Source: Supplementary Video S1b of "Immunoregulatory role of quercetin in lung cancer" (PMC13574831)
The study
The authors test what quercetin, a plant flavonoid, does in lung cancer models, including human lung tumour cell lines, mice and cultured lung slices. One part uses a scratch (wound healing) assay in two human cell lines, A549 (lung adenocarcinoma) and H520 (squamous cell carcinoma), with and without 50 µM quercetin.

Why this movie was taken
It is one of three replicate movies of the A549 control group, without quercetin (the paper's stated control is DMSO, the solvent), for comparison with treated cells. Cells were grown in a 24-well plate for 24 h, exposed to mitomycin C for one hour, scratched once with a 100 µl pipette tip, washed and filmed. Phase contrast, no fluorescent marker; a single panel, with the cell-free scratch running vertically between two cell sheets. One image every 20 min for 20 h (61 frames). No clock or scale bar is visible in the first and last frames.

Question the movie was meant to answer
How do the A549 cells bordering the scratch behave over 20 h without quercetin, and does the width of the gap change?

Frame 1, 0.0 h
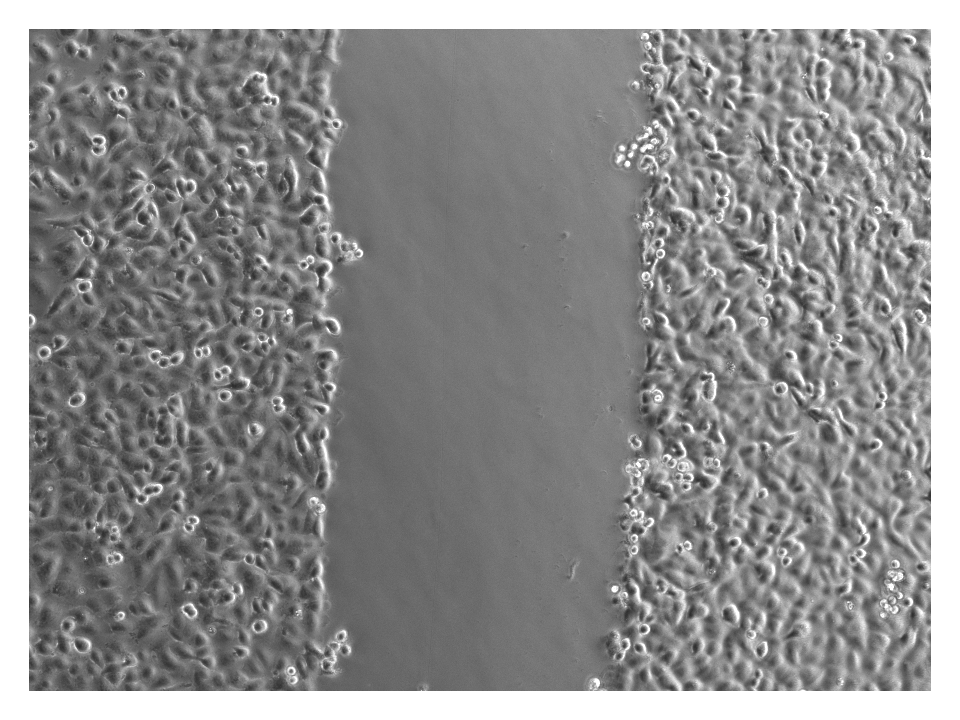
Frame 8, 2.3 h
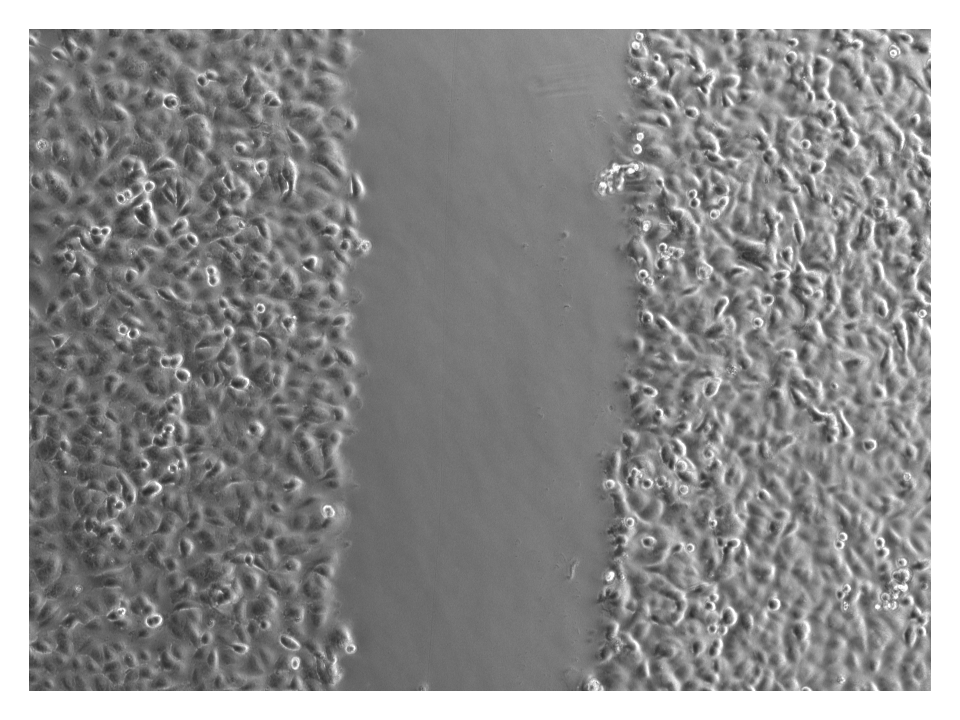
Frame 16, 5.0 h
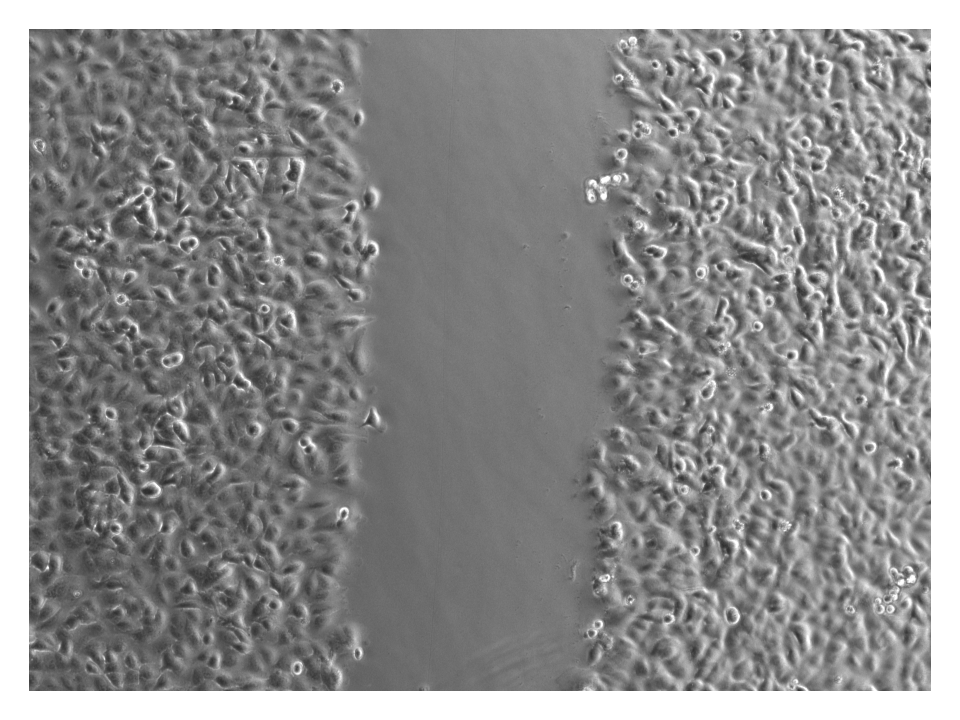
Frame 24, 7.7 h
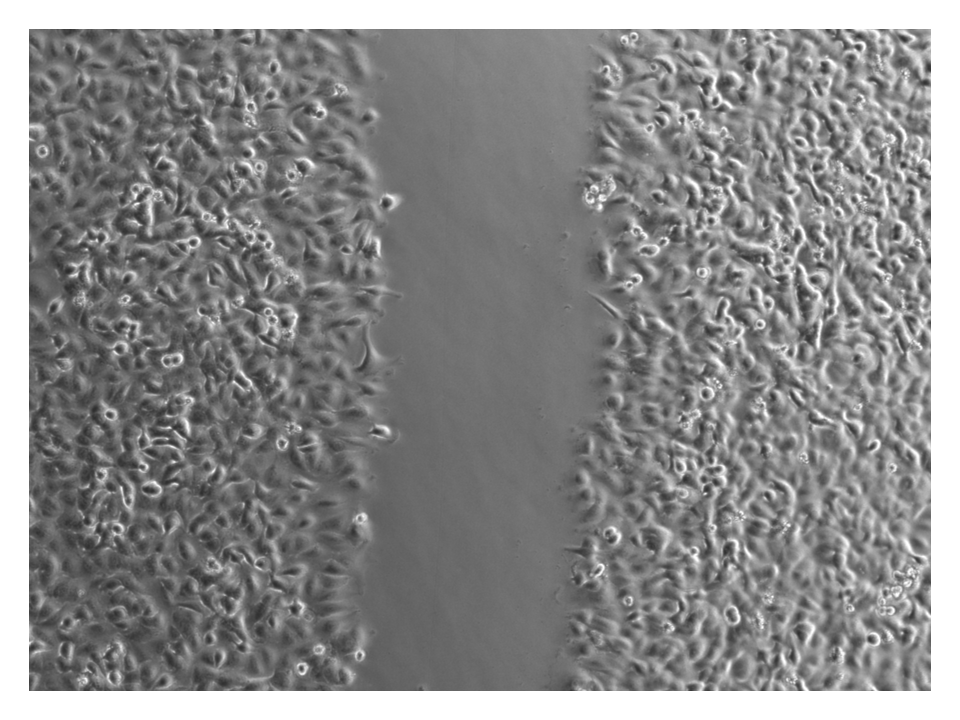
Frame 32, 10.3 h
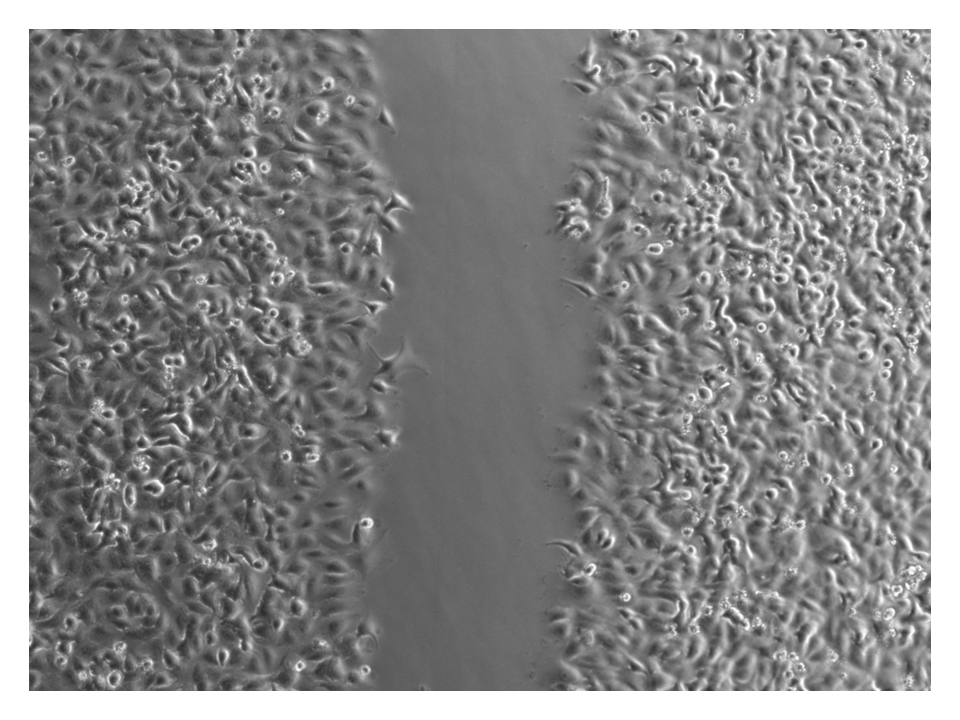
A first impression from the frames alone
Rounded cells change fate from division to breakdown within a few hours. Frames: around 4.0 to 5.0 h several rounded cells, including two close together just behind the front, split into pairs and some flatten. From about 5.7 to 7.7 h, cells that round in the same zone become knobbly or granular, and no clear division is seen among those followed. Established: a DNA crosslinker should block cells that still have to replicate more than cells already past S phase. Inference: the last divisions may be G2 cells draining through, and the switch time may report where cells stood in the cycle at exposure. Mitotic failure, p53-driven apoptosis and medium effects are not separable here.

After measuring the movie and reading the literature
Divisions fade by six hours, breakdown takes over
In this lung cancer control movie 36 of 41 clear cell divisions fell in the first five hours counted, and 72 of 74 cell breakdowns came afterwards, a pattern that fits the one-hour DNA-damaging pretreatment but cannot be pinned on it without an untreated comparison.

What cannot be tested comes first. No movie lacks mitomycin C, and no cell-cycle marker was used, so why division stops here is inference.

What is seen is solid in this movie. Close-ups show two neighbouring cells behind the left front rounding, splitting and flattening between frames 12 and 18, while from frames 15-17 other rounded cells in that strip become knobbly and stay so. Across the field, 162 transient roundings were scored with time hidden. Of 41 sure divisions, 36 fell in frames 5-16 (1.3-5.0 h) and five later, at 5.7-12.0 h. Of 74 distinct breakdowns in two blind samples, 72 came after frame 16. Pasted real divisions were recovered at 77-79% early and 56-71% late, so the fall remains about 17-fold after correction.

Several measurements narrow the first reader's wording. Breakdown rises gradually to the end, so this is two overlapping waves and not a switch. Five late divisions show that the stop is not complete. 'Change fate' is not supported for individual cells: 11 of 41 division sites had a later breakdown nearby, against 9.4 expected by chance. Ring size did not separate dividing from dying cells, so some failed mitoses may be among the breakdowns.

In the only other usable control, S1c, 6 of 8 sure divisions were early (p=0.002), but the fall was shallower and detection there weakened late. S1a is out of focus. Among quercetin wells, S2b weakly agrees, S2c shows no divisions and S2a could not be scored.

All wells had one hour of mitomycin C before filming, at an unstated concentration. That cells in G2 or late S finished dividing while others were held and later died is the most likely reading, at about 55%. It matches a one-hour topotecan pulse in breast cancer cells, where G2 cells divided over 0-8 h and S-phase mitoses went missing, and cisplatin, where escaping cells divided early and most deaths came without mitosis. General decline of the culture or an initial burst of mitoses remains possible; the gap kept closing throughout, from 292 to 143 px.

The paper uses these movies for gap area; no division or death count was found, though the Fig. 5 image was not available. The new part is small: the timing in this setting. The decisive experiment is FUCCI-marked A549 filmed with and without mitomycin.

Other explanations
1. General decline of the culture (crowding, washes, stage conditions, light, ageing medium). For: no drug-free control; death rises slowly. Against: the gap keeps closing throughout, 292 to 143 px, so cells stay motile; but closure also slows. About 25%.

2. An opening burst of mitoses from scratching, washing or fresh medium that simply ends. For: the rate is highest in the first frames. Against: no return to a steady rate over the next 14 h. Not testable here. About 15%.

3. Detection artefact. Against: pasted divisions still found at 56-71% late versus 77-79% early; the fall remains about 17-fold. Below 3% for the main movie; more of a concern in S1c.

4. Mitotic failure: later rounded cells are mitoses that die. For: a few (strips 59, 77) stay smooth for 2-3 frames before blebbing, and ring size does not separate the classes. Against: breakdown roundings last longer (median 5 versus 3 frames; partly how they were chosen). Minor share possible, perhaps 15%.

5. Daughters of early divisions die. Tested: 11 of 41 division sites had a later breakdown within 22 px; random placement gives 9.4 (95% range 4-15, p=0.33). In strips of those 11 sites, daughters flatten and the later breakdown could not be traced to them by eye. No excess, but not excluded without tracking.

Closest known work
Nearest opened: PMC2747574 (passages). One-hour topotecan pulse on MCF-7, time-lapse: G2 cells continue dividing over 0-8 h, S- and G1-cell mitoses are prevented, deaths appear in the gap. Same: short genotoxic pulse, early divisions, then a gap with death. Differs: topoisomerase poison, breast cells, BrdU phase labels, untreated control.

PMC5029634 (opened, passages): cisplatin single-cell fates; late-S/G2 cells slip into mitosis at about 3.5 h, most death in interphase without mitosis. Differs: head and neck cells, not a scratch assay.

PMC5528889 (A549 with cisplatin; opening read; full-text word search gave no match): G2/M arrest and apoptosis, no single-cell timing in what I read.

PMC7310836 (not opened): mitomycin with a modified scratch assay, senescence.

What is left as new: only the timing in this setting, A549 after mitomycin in a scratch assay. No paper giving it turned up in eight title-and-abstract searches, which is weak evidence of absence.

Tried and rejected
Late detection loss as the cause in the main movie (pasted divisions; rate ratio stays about 17). Repeated frames or drift (none in the window). Ring size as a class separator (failed). Death at division sites (11 of 41 versus 9.4 by chance, a check: no excess). S1a (defocused) and S2a (almost no candidates) as test movies. My earlier remark that death is mostly inside the sheet is dropped, because it was not measured.

